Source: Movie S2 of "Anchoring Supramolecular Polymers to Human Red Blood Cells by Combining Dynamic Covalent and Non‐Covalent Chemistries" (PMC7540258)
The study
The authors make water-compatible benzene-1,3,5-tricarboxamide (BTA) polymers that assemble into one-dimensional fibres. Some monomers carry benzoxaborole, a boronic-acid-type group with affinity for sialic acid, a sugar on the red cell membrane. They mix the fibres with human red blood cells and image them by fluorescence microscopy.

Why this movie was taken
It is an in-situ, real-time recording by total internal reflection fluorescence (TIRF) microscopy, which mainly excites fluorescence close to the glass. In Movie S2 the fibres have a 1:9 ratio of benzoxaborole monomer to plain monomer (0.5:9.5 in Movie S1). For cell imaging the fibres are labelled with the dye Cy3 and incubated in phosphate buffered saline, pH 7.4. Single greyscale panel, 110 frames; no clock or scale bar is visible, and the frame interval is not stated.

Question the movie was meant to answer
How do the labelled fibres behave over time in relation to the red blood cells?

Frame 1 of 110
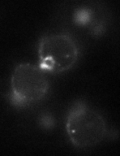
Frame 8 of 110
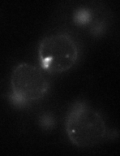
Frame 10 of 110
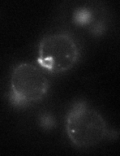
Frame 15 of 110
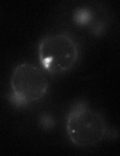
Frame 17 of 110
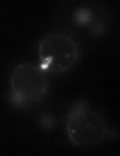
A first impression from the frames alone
Attachment does not spread: one firm anchor, but no lasting capture despite many close approaches. Frames: the anchor lasts throughout, while the free end approaches the lower cell repeatedly (17, 27, 38, 56, 61) and the tail passes both membranes (66-75) without being held. Both cells carry some Cy3 signal, so both bind material to a degree. If benzoxaborole were spread evenly along the fibre, a neighbouring stretch beside the anchor should have a good chance of zippering down. Inference: receptor-binding monomers may have gathered at the anchor and left the rest depleted, the anchor may be a rare favourable membrane site, or capture may need a long aligned contact. A height gap between fibre and membrane would also explain the misses.

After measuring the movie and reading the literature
Fibre held at one spot, rest moving
In one recording of one cell pair, a fluorescent fibre bundle stays fixed to a spot on a red blood cell while the rest moves, but whether the moving part touches or briefly sticks to a membrane elsewhere cannot be settled, and the paper already reports the one-ended anchoring.

Two things limit this finding before anything else: the sample is one bundle on one cell pair, and the tests that would decide the cause (3D contact, position of the binding monomer, control movies) cannot be run here.

What is seen. One patch on the upper red cell stays bright in 110/110 frames after correcting for per-frame rescaling and varies by 3-9%, against up to 41-87% in the moving part. The held area does not grow within a constant-focus block. The moving part forgets its shape within about three frames. The far excursions are brief: 6/110 frames at one leftward point, longest run 2.

What speaks against the reader's version. A second spot, 7 pixels from the anchor, is occupied in 107/110 frames and lies at the projected junction of the two cells. It is less steady and may be a fold, but a second contact is not excluded, so 'one anchor, no lasting capture' must be narrowed to 'no visible spreading of the main anchor'. 'Many close approaches' cannot be counted: between 1 and 102 of 110 frames fall within one pixel of the lower cell, depending on the fitted outline.

Why misses may be apparent. Focus steps at frames 59/60 and 88/89, and before frame 1 in the other file. When cell outlines are sharp the anchor is haze, and the reverse later; the tail at 66-76 is diffuse beside a sharp anchor. The anchor thus sits at another height from the cells' widest plane (inference; fitted radii fall unevenly). In 4 of 9 sharp-outline frames the bundle brightens at the junction, so some contacts are probably real.

The other file is no repeat: 72/72 shared frames match at a fixed lag and crop, and residuals outside the bundle agree, though the captions state different compositions. The reason is unknown.

The source already reports one-ended anchoring, patchy binding and possible clustering of the binding monomer; its stills S29-S38 do not test failed capture. A 2025 PNAS paper showed clustering of this monomer on anchored fibres on sialic-acid bilayers, with floating segments and zipping. What remains new is only non-capture by a neighbour, plausible but unproven.

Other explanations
Shares overlap.
1. Second contact at the junction, so attachment is not single (about 35%). For: 107/110 frames, coincides with the junction. Against: CV several times the anchor's; the fibre must pass near there anyway.
2. Rare favourable site, or capture needs long aligned contact (about 35%). For: patchy binding in the paper, weak bonds. Against: no direct evidence here.
3. Benzoxaborole gathered at the anchor, tail depleted (about 20% here). For: proposed by the authors; shown on model bilayers. Against: invisible in this movie.
4. Cleft constraint or stiffness of a thick bundle (about 25%). For: sits at the junction, returns to similar folds. Against: not separable from thermal motion.
5. Display artefact making the anchor or motion (under 3%). Rescaling is real, but the anchor survives renormalisation.

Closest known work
PMC7540258 (opened): source; same one-ended anchoring and clustering hypothesis.
PMC12452917 (opened in passages, PNAS 2025), nearest other paper: BTA-Ba on sialic-acid (GD3) bilayers; partly bound fibres with alternating clustered and floating segments; STORM with dye on the Ba monomer shows relatively uniform spread on free fibres and clusters at a few sites when anchored; zipping described. Differs: model membrane, not cells.
PMC12076489 (opened in passages): BTA-Ba for antibody recruitment; passages read do not analyse a free end.
PMC11273342, PMC4874009 (abstracts only): heterogeneity and exchange in fibres, no cell capture.
Left as new: only the possible non-capture by a neighbouring cell, in 1 bundle, unproven.

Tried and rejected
Contact counting against the lower outline: 1 to 102 of 110 frames depending on outline. Second movie as a repeat or composition comparison: same recording. Raw brightness changes: per-frame rescaling. First circle fits: wrong starting centre, redone in a check. Growth of the anchor across focus steps: focus alters area, so only within-block values used. Search for one-end-tethered fibre capture: nothing relevant.

